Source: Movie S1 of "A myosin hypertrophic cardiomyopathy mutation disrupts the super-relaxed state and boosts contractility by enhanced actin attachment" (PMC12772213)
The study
The authors compare purified wild-type human β-cardiac myosin with M493I, a mutant that causes hypertrophic cardiomyopathy, using bulk kinetics, optical trapping and in vitro actin gliding assays.

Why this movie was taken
It is the wild-type sample of the gliding assay; companion movies show the mutant and a 50-50 mixture. There are no cells. Two-headed myosin fragments (HMM, made in mouse C2C12 cells) are attached through an antibody to a coverslip, loaded at 10 µg/mL, and are not labelled. The bright lines are actin filaments (actin purified from rabbit skeletal muscle) labelled with rhodamine-phalloidin, in buffer with MgATP and methyl cellulose at 32 °C. Single panel, fluorescence. The methods give camera capture at 30 Hz, but the frame interval of this file is not stated and no clock is printed; some frames are repeats. For presentation, background was subtracted and images smoothed. Scale bar 10 µm (about 65 pixels).

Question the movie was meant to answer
How do actin filaments behave on a surface coated with wild-type myosin, do they move, and if so how fast and how continuously?

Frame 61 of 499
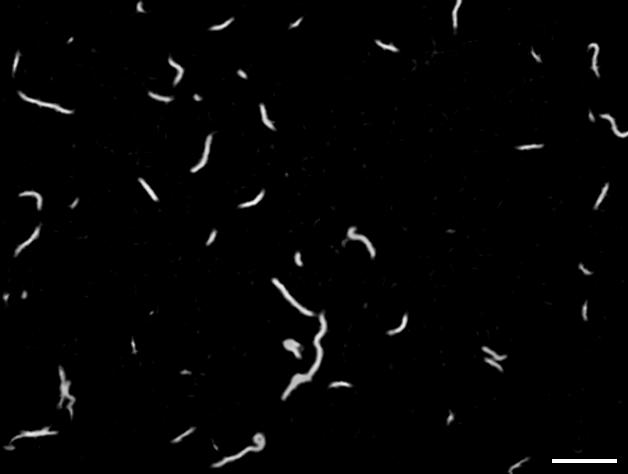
This is muscle contraction reduced to two proteins and turned upside down. Unlabelled two-headed fragments of wild-type human β-cardiac myosin are held on the glass, and the visible lines are actin filaments, labelled along their length by rhodamine-phalloidin. With MgATP, each head binds actin, swings its lever arm as phosphate leaves, releases ADP, and detaches when new ATP binds. Because myosin strokes toward actin's barbed end, a free filament should glide pointed end first. Each head is attached for only a small part of its cycle, so continuous gliding needs many heads taking turns, while methyl cellulose keeps filaments from diffusing away. The assay asks whether this wild-type ensemble moves actin, how fast, and with how many pauses, as the baseline for M493I.

Here the filaments are well separated and point in all directions, most about 2 to 8 µm long, with a few longer strands and compact tangles. Several curve or hook tightly over a few micrometres, sharper than thermal bending usually makes actin of this length. Probably motors are pushing filaments whose front is held or steered, though bends fixed during landing would look similar. One frame cannot show motion, and filament polarity is not marked, so speed and direction remain open.

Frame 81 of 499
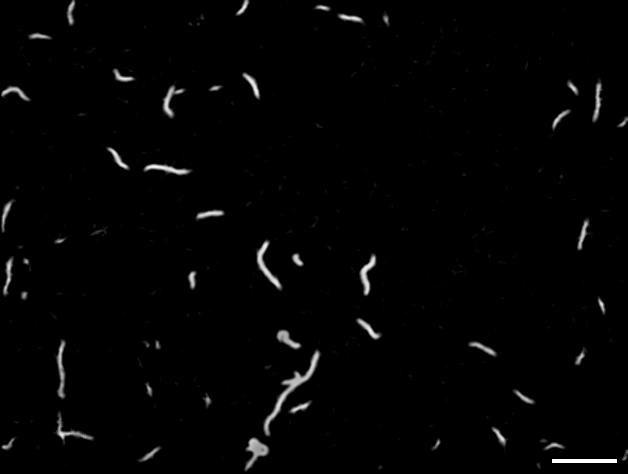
Wild-type myosin is moving the actin. Most filaments glide lengthwise, with the rear following the path of the front, and they head in many directions. Two neighbours even separate in opposite directions, so flow or drift cannot explain it. The direction is set by each filament's polarity; the leading end is presumably the pointed one. Several clear gliders cover roughly 6 to 7 µm with steady progress and no obvious pause. At 30 Hz that would approach 10 µm/s, far above the roughly 1 to 2 µm/s usual for this slow myosin, so the file is probably time-lapsed or sped up.

Bends also form and straighten along the way, so many are not fixed at landing: one glider's hooked rear straightens as its front buckles into an S. Near the lower edge, a strand's free arm shortens toward a coil that stays put, fitting motors pushing against a held front. A few short pieces barely move, perhaps stuck on inactive heads.

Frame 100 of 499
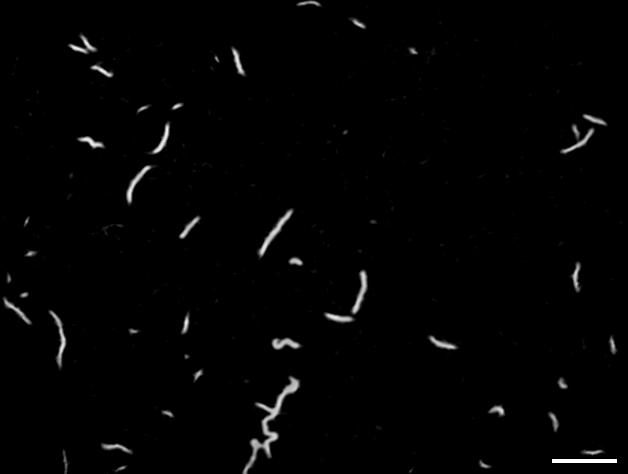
The wild-type ensemble keeps actin sliding without visible stalls in most filaments. Several advance roughly 6 µm again, about as far as before, and a short fragment of 1 to 2 µm covers about the same distance as filaments several times longer. Speed that barely depends on length suggests enough heads touch even a short filament to keep it moving. Filaments also cross and carry on, so contact between them need not stop motion.

Steering is clear now: where the front turns, the bend stays put while the rest slides through it, as expected when heads along the length hold actin to the path its front chose. One filament curls into a compact knot, then runs out nearly straight, probably because a held front was released. The long strand near the lower edge crumples into a zigzag: its front slows as it reaches the coil there while its rear advances 5 to 6 µm, so rear motors push faster than the front moves. The coil itself unrolls toward the edge, so its own hold is giving way. One short piece only pivots in place and another barely moves, probably because each is pinned.

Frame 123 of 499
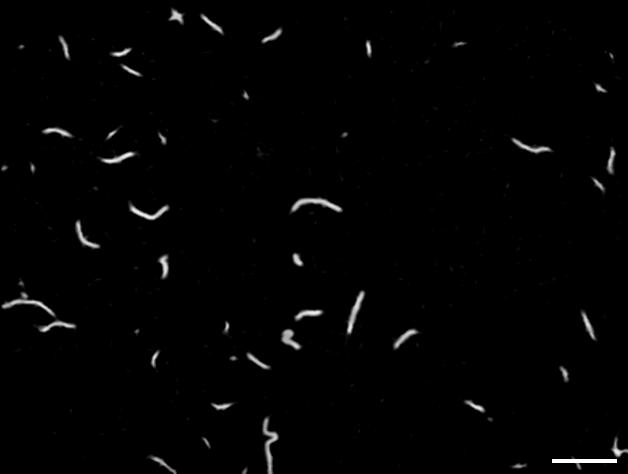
Most filaments are still carried steadily by the wild-type heads. A long central one advances about 8 µm, its front turning while the rest follows, at nearly the same distance per frame as before. Speed is not uniform, though: a straight neighbour of similar length makes only 3 to 4 µm, probably slowed by a few non-cycling heads acting as a brake.

Holds can be brief. One filament's front almost stops while its rear kinks and draws up, then it runs on at full pace. Another keeps one end fixed and curls from an S into a tight hook, as expected if motors push against a pinned front. A faint, blurred shape in the left half sharpens within a few frames into a filament about 3.5 µm long that then glides off, so the heads can still capture actin, probably from just above the surface.

The strand at the lower edge slides out of view through its stationary zigzag. Two pieces leave it, including its apparent side branch. The piece at its top departs opposite to the strand's travel, which favours an overlapping filament of opposite polarity over breakage, though a broken fold remains possible.

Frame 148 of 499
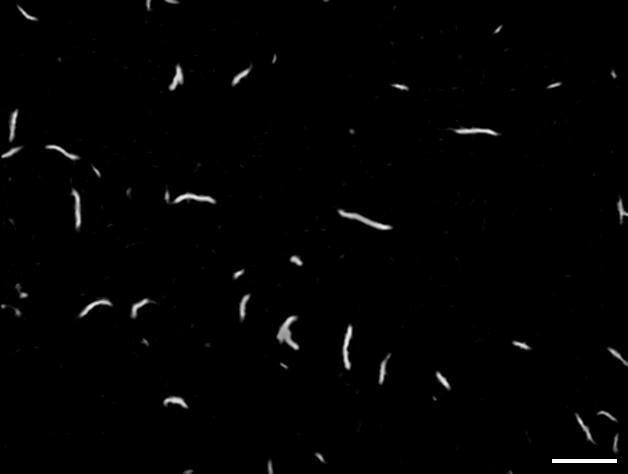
The wild-type heads keep driving actin at much the same pace: the long central filament advances nearly 8 µm, about its own length, and several others cover 8 to 9 µm. The slow straight neighbour now makes about 5 µm rather than 3, which fits a drag that eases, perhaps as a few slow-detaching heads let go.

Path-following is especially clear in the V-shaped filament: its corner stays in place while the rear slides through, leaving it nearly straight. The zigzag strand at the lower edge likewise straightens as its tail runs out of view.

Crossings produce short-lived branched shapes. The star near the upper edge resolves as a filament leaves it, then meets another glider to form a new A-shape. A short fragment passes across a longer filament and both carry on. This supports overlap as the source of such shapes.

One slower glider runs onto the central coil, which keeps changing shape in place and is probably still pinned; whether the glider will be trapped there is unclear.

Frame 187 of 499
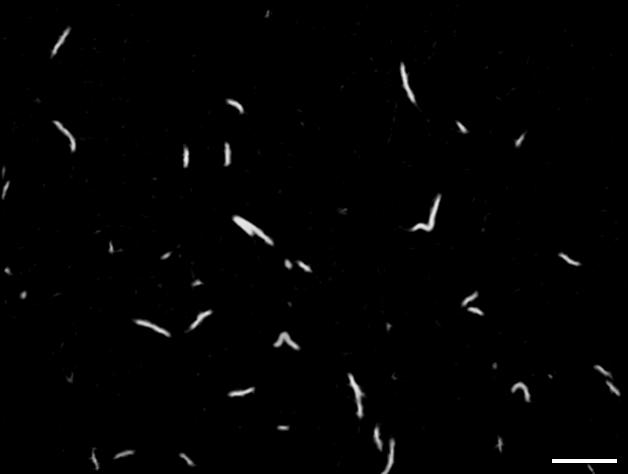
The wild-type heads sustain their pace: the long central filament advances about 11 µm over this longer interval, close to its earlier rate per frame. Its front turns almost at right angles while the rear slides through the bend, without a visible stall. The slow straight neighbour makes about 7 µm, so its drag persists rather than continuing to ease.

The glider that ran onto the central coil was not trapped. It slides off, exposing a filament whose lower end stays put while the rest folds from hook to inverted V. This fits motors pushing against a local hold, probably an inactive head or stuck actin end.

Above it, two filaments meet nearly head-on; one turns and slides alongside the other in the opposite direction, forming a thicker overlap. Opposed motion on the same patch is expected because the flexibly attached heads follow each actin's polarity. Methyl cellulose crowding may favour this alignment. The A-shape near the upper edge also separates, further supporting overlap over branching.

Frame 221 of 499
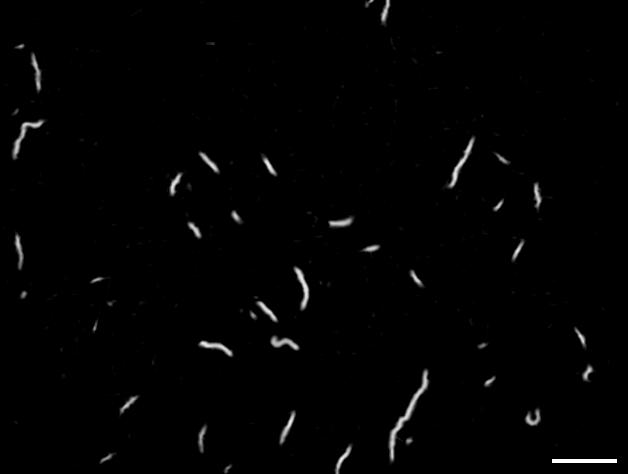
The wild-type heads hold their pace over a wide range of actin lengths. A strand about 15 µm long slides fully into view at the lower edge, advancing roughly 11 to 12 µm, while a short fragment of 1 to 2 µm covers nearly 11 µm. That fragment slides along one of the overlapped pair in the opposite direction and emerges unslowed. The pair also slides apart, each partner keeping its heading, so the overlap was temporary. The straight filament that lagged for so long now covers about 7 µm in 20 frames, full pace, so its drag has let go.

The pinned filament keeps its lower end in place throughout, while the rest winds into a compact coil and reopens into a wave like one it made about 44 frames earlier. This fits motors pushing against a held front over and over: each push bends the actin until its stiffness or changing motor contacts reverse the bend.

A faint, blurred spot above and right of it sharpens into a filament about 3 to 4 µm long. Probably actin hovering or loosely tethered above the glass has been captured by surface heads, though its subsequent gliding remains to be seen.

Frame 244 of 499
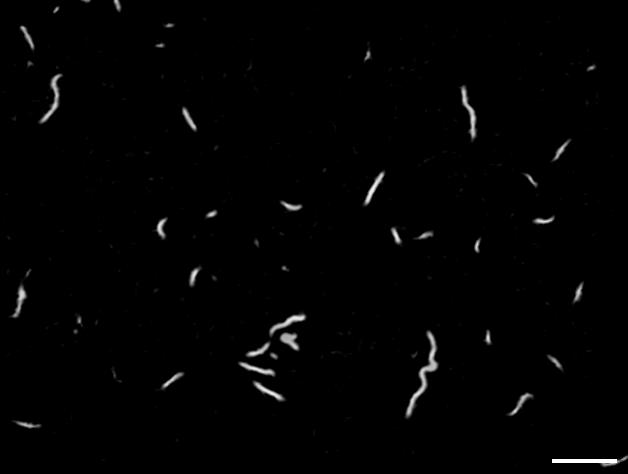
The wild-type heads still carry most filaments about 7 to 9 µm, with no general slowing. The newly appeared filament glides too, its leading end advancing about 9 µm as its visible length grows from roughly 3.5 to 5.5 µm. This supports capture from above the surface: more of it probably settled onto the heads, since polymerization is unlikely without added free actin.

The long lower strand shows a hold developing. Its front slows midway while its rear keeps coming, and the body near the front buckles into a zigzag, as expected when rear motors push faster than the front advances.

The pinned filament keeps its lower end fixed and winds up again, roughly 44 frames after it last did so. Repeated winding with one end fixed is the beating or spiralling known for filaments pinned in gliding assays, where surface defects or inactive motors can act as the pin (PMC12056559). A glider meets it, turns sharply and leaves. Two short fragments meet in a T and separate at normal pace.

The small hooked filament near the lower right barely shifts overall yet unrolls from a U and arches over, probably sliding along a tight S-shaped path, so net displacement underestimates its sliding.

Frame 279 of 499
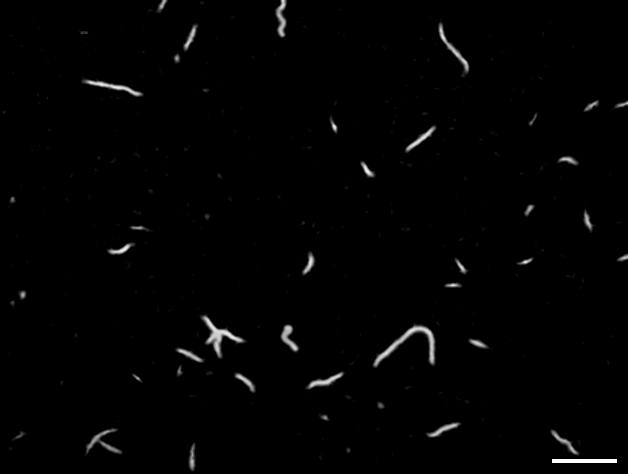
Wild-type heads keep most filaments gliding, and a developing hold has cleared. The long lower strand's front turns over through roughly a U-turn and runs on, while its rear slides up through the nearly stationary kinks, leaving a smooth arch about 10 µm farther along its path. Its slowing was therefore temporary, with rear motors never stopping. Other clear gliders also cover about 10 µm, close to the earlier rate per frame.

Two short filaments curl up and then straighten and glide away. Coiling so tightly suggests motor force rather than thermal bending, probably pushing against a brief hold. A strand entering at the upper edge now does the reverse: it comes in straight, then its front nearly stops and the visible part buckles into waves as the rear pushes in.

The central filament keeps its lower end pinned; the glider crossing it leaves and joins others in a new star. Earlier stars at the left resolved into separate filaments, consistent again with overlap.

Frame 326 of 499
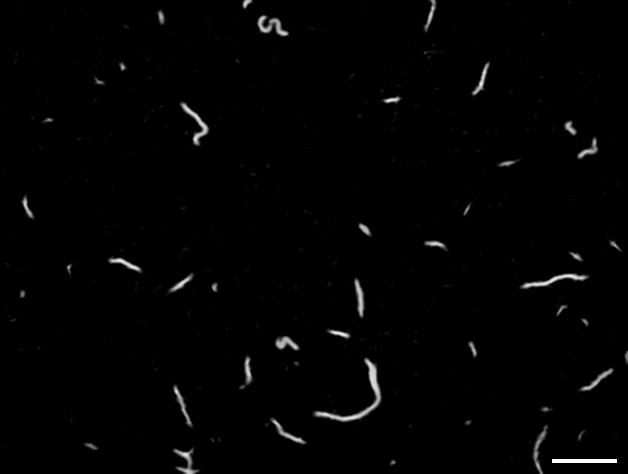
The wild-type heads show no sign of running down: clear gliders of different lengths cover roughly 15 to 16 µm over this interval, about 0.34 µm per frame, close to the early rate. ATP and active heads therefore remain sufficient, though real speed still cannot be calculated.

The long strand, free of its earlier hold, keeps this pace while its front turns sharply. It meets a shorter filament at the turn, briefly making a Y, and the two part without a visible stall, so the join was again overlap. The neighbouring star also comes apart into separate gliders.

The strand at the upper edge shows the opposite. Its front stays held as the rest arrives, so the body packs into a coil, becomes a loop and partly reopens. Like the still-pinned central filament, it probably combines continued motor pushing with a local hold that may be an inactive head. Failure to advance here is thus a local restraint, not an ensemble slowdown.

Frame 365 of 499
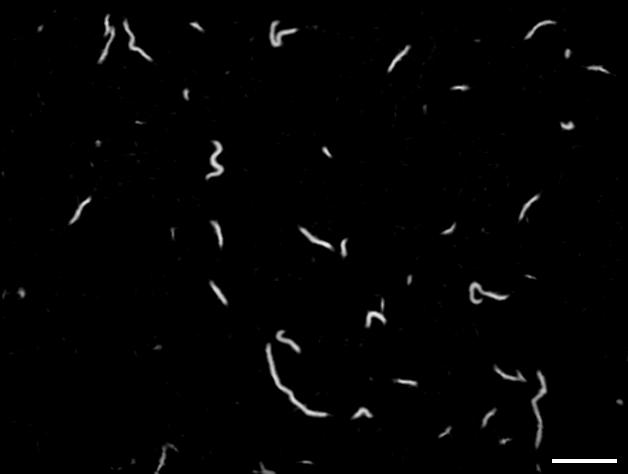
The wild-type heads keep actin moving at the earlier rate, with clear gliders covering about 12 to 14 µm. The long strand's thickened rear separates into a short filament and a strand that still measures about 15 µm, so this was overlap and the strand did not break. A second filament meets the strand from below, slides along it in the opposite direction and leaves past its rear, while the strand keeps its pace.

The strand's front slows briefly and hooks, then runs on, and the body slides through the kinks left behind. That fits a momentary hold with rear motors still pushing. Tight bending does not need a hold, though. An 8 µm filament near the upper left snakes through narrow S-turns and gains only about 6 µm overall, yet in about 30 frames its rear slides up to where its front had been. At the right, a 10 µm filament curls its front into a hook about 3 µm across while its rear keeps coming without folding, so this is probably a tight turn.

Longer holds persist. The central filament's lower end stays pinned as the rest knots and reopens, and the coil near the upper edge reshapes without leaving.

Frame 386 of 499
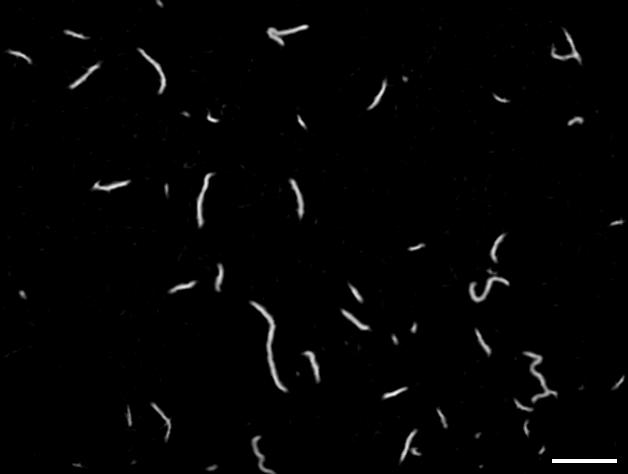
The wild-type heads keep their pace, with the long strand advancing about 7 to 8 µm, and the longest-lasting hold finally gives way. The central filament's lower end, fixed to one spot for nearly 300 frames, moves off while the rest slides through the corner behind it, leaving a nearly straight glider about 5 µm away. No fragment is visibly left behind, so probably a slow-detaching head or weak contact let go, rather than the actin snapping.

The 10 µm filament at the right completes its tight turn. Its front circles a loop about 3 µm across, crosses its own rear and emerges, while the rear follows at near-normal pace. Heads therefore drive actin fully even where net displacement is small.

At the lower right, a long filament's front nearly stops while its rear advances about 7 µm, folding the body into a zigzag, so a new hold is probably forming. Near the upper edge the opposite begins: the held front of the coiled filament creeps out by about 2 µm, less than a quarter of normal speed, as the coil behind it starts to unroll.

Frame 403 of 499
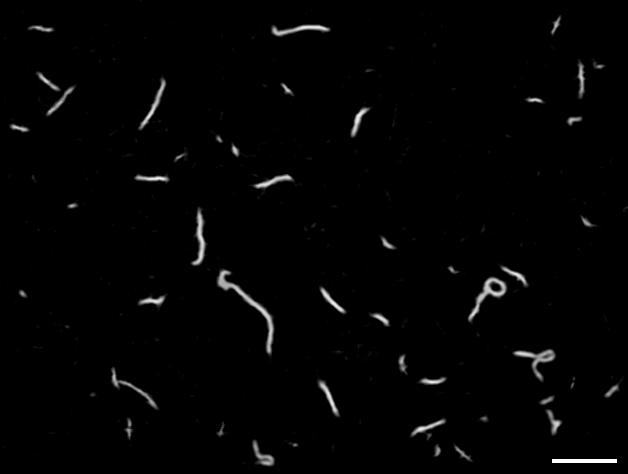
The wild-type heads hold their pace: the long strand and several other clear gliders advance about 6 µm, again close to 0.35 µm per frame. A 4 µm filament ahead of the strand curls into a U less than 2 µm across, then opens and overlaps the strand's front. The strand does not slow, so the hook now at its tip is probably the second filament rather than a new hold.

The 10 µm filament at the right winds from an S into a ring about 3 µm across, probably with its front following its own rear. A neighbour appears to have run onto it, supplying at least part of the tail.

At the lower right, the zigzag's front gains only 1 to 2 µm while its body folds into a loop, supporting a hold there. The upper filament goes the other way: its formerly held front runs out by 3 to 4 µm, just over half normal speed, while the coil behind straightens through a bend that stays put. At the lower edge, a filament that had been sliding in stops; its upper front stays at one spot while the body folds into a loop, so another hold has probably formed.

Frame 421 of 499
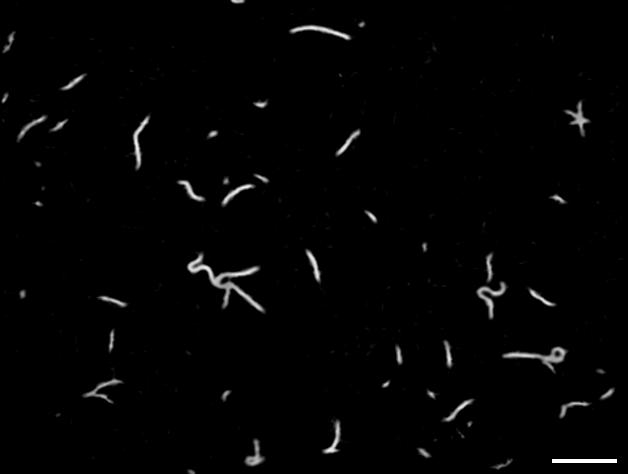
The wild-type heads keep pushing at the earlier rate, and the long strand's tip was not held. Its rear advances about 6 µm with no buckling while the hook closes into a ring about 2.5 µm across, from which two arms run out. The longer is probably the strand's own front after its turn, and the shorter the second filament leaving the overlap. A third filament makes a hairpin turn, its rear following by 6 to 7 µm, and runs up against the ring.

The filament from the coil near the upper edge is now fully uncoiled: its front and rear both move about 3 µm the same way. That is still only about half normal speed, so some drag remains, perhaps from slow-detaching heads, although no part of it stays fixed.

At the right, the ring opens into a wave as a separate piece emerges above it, supporting overlap. The lower-right fold partly straightens, but its far end gains only about 2 µm, so restraint probably persists there. At the lower edge, the filament held at its upper end stays put while its body winds up.

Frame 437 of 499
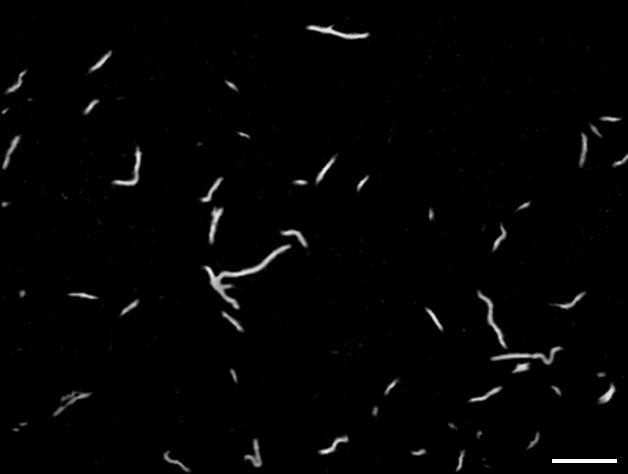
The wild-type heads keep their pace, and the central ring resolves as separate filaments. The long strand's leading end advances nearly 6 µm, while its rear feeds through the hook left behind. This confirms that the longer arm was its own front and that the tight turn did not brake it. The shorter arm runs out as the second filament and detaches. The third is drawn into the junction from behind as a tip emerges beside it, so it is probably turning back sharply. The star at the right likewise separates into several gliders.

The 10 µm filament unwinds and runs out about 5 µm, again showing that motors drive a coiled filament without it being pinned.

Restraint stays local. The filament freed from the upper coil still makes only about 3 µm, so its drag persists. At the lower right, the fold's loop opens into a wave, but its far end gains only about 2 µm, so it probably remains partly held.

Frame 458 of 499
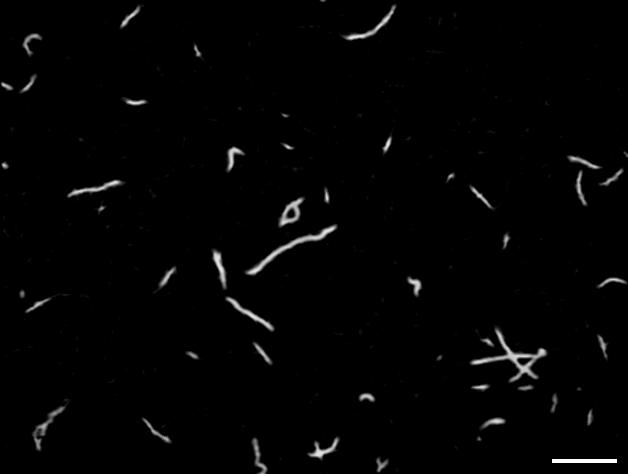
The wild-type heads hold their pace, and the last drag on the filament freed from the upper coil eases. It creeps at about half speed at first, then runs at near-normal speed, gaining about 6 µm in all. No break is visible, so probably the slow-detaching contacts let go.

The long strand advances nearly 8 µm and leaves the junction still about 15 µm long. The third filament confirms its hairpin turn: its front passes its own rear and runs away from the strand, and its kinked body straightens. The second filament glides off ahead of it. Beside the strand's front, a different short filament that has glided in from the right curls into a C, and another glider runs onto it to make a new small ring, probably an overlap. Before that, the glider let a short fragment slide along it the opposite way and off its rear.

At the lower right, the 10 µm filament crosses the folded one and still covers 6 to 7 µm. The fold's far end gains about 3 µm as its wavy rear shrinks to a knot, so restraint there is weakening but probably not gone.

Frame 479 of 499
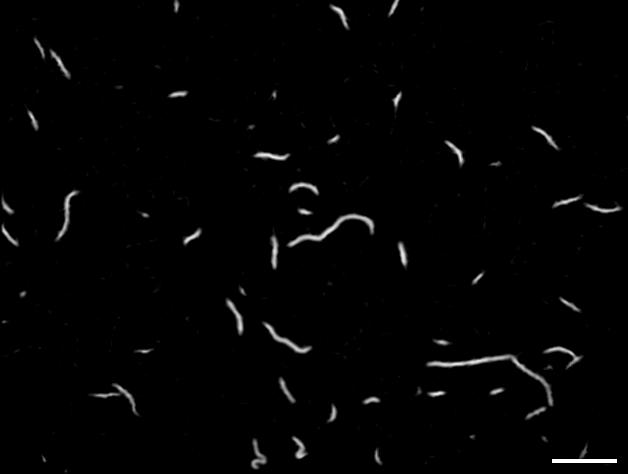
The wild-type heads keep their pace, and the long-restrained filament at the lower right is now free. Its far end creeps briefly, then runs straight out by about 7 µm in all, near full speed, while the knot at its rear unrolls. Motors had apparently been loading it all along, so losing a few slow-detaching contacts would be enough to restore gliding. The neighbouring 10 µm filament slides past on its own heading.

The small central ring opens into two filaments, confirming overlap. One arcs away; the other runs down across the long strand's rear, briefly makes a V with it and emerges unslowed. The strand advances over 7 µm, bending at its front without buckling behind. A small crumpled filament to its right also straightens and glides off.

Holds still arise locally: at the lower edge, one filament's upper end stops while its incoming body curls into a hook, probably motors pushing against a new pin. Its neighbour's upper end has kept one spot far longer, since about frame 392, as the body below repeatedly loops and straightens.

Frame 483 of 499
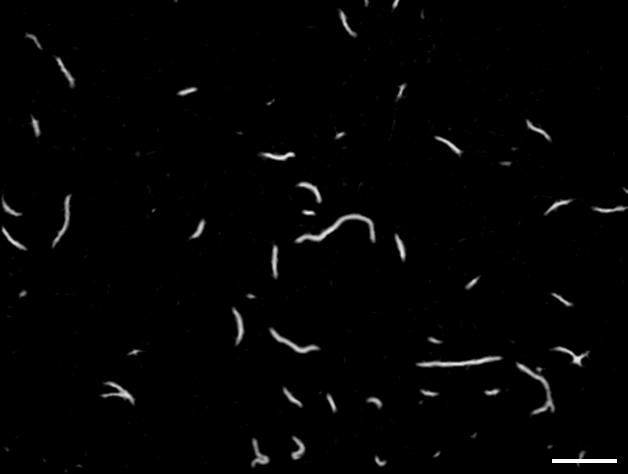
The wild-type heads keep their pace over this short interval: the long strand's front and rear both advance about 1.4 µm without buckling, again close to 0.35 µm per frame.

At the lower right, a line that looked continuous parts into two filaments. The freed one, now about 13 µm long and nearly straight, slides off one way, while the 10 µm filament moves the other, opening a gap of about 2.5 µm. As they were seen earlier as neighbours, these are most likely oppositely polarised filaments that touched near their rear ends, not one that snapped. The 10 µm filament's leading end then meets a short glider, forming a hook-like junction. At the left, two gliders moving in nearly opposite directions cross into an arrowhead, with neither visibly stalling.

Both filaments at the lower edge keep their upper ends in place as their lower parts reshape, so both holds persist. The longer-held one is folding back toward a looped shape it had nearly 90 frames earlier, as if pushing and unbending repeat while its front stays pinned.

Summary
Surface-bound wild-type β-cardiac myosin heads bind actin, stroke, release ADP and detach with new ATP. Many heads taking turns move each filament lengthwise, in a direction set by its polarity. The first frame noted (61) could not show motion. From frame 81 to 483, filaments ran in all directions at a typical 0.31 µm per frame, the clearest gliders at about 0.35, with no rundown. Fronts steered and bodies followed, sliding through stationary bends. Filaments crossed, overlapped and separated, producing temporary stars, rings and branches.

Failures to advance were local. The central filament's front stayed at one spot from about frame 75 to 363, coiling and reopening, until it escaped by frame 386. A filament entering at the upper edge was held by 279, began to creep by 386 and was back near full speed by 458. A lower-right hold began by 386 and cleared by 479. The long strand buckled at 244 but ran on by 279. At the lower edge one front has been held since about 392, joined by a second by 479. These patterns fit active motors pushing against a few non-cycling or slow-detaching contacts, which are not themselves visible.

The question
This movie answers it partly. It shows clearly that wild-type myosin moves actin: frames 61 to 81 establish gliding, and opposed headings exclude flow. Motion is mostly continuous, with the typical step staying between 0.30 and 0.33 µm per frame throughout. Exceptions are individual: a dragging filament (123 to 187, at full pace soon after), brief stalls (123, 244 to 279) and long holds. Speed in µm/s cannot be obtained because the frame interval is unknown; no repeated frame is evident, so 30 Hz would imply an implausible 10 µm/s. About 1.45 µm/s is reported for similar wild-type HMM (PMC7895523), which would need roughly 0.2 s per frame, but that is a guess. Tracked the same way, the M493I movie moves about 0.09 µm per frame and the 50-50 mixture about 0.10. If all three share one frame interval, the mutant is some 3.5 times slower and dominates the mixture; one movie of each cannot establish this.

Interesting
First, pinned filaments coil for long periods and then resume gliding, apparently unbroken. The central one repeats its shape irregularly, once after about 44 frames, and one at the lower edge after nearly 90. Beating and spiralling are known for filaments pinned in gliding assays (PMC12056559). Holding is certain; the cause is a guess: inactive heads, actin damage or non-specific adhesion. Removing ATP-insensitive heads by an actin spin or masking them with unlabelled actin raises the motile fraction in other work (PMC6494787), although the spin can also lower speed; doing so here and mapping whether pins recur at the same spots would separate these. Such pins could also be mistaken for a mutant's slow detachment.

Second, length hardly matters above about 1 µm: fragments of 1 to 2 µm and filaments of 3 to 5 µm both move about 0.31 µm per frame, and a 15 µm strand keeps similar pace. This suggests that even short filaments engage enough heads for near-maximal speed. Below 1 µm about half the measurements show almost no progress, perhaps because too few heads engage or the pieces are stuck; small spots are also harder to track. Tracking speed against length at lower myosin densities would test it.

Third, filaments slide alongside each other in opposite directions and emerge unslowed (187 to 221, 365). Flexible head attachment explains the opposed motion; methyl cellulose crowding may promote the pairing. The passing is clear, the cause uncertain. Varying methyl cellulose and using two actin labels or end-marked actin would test it.

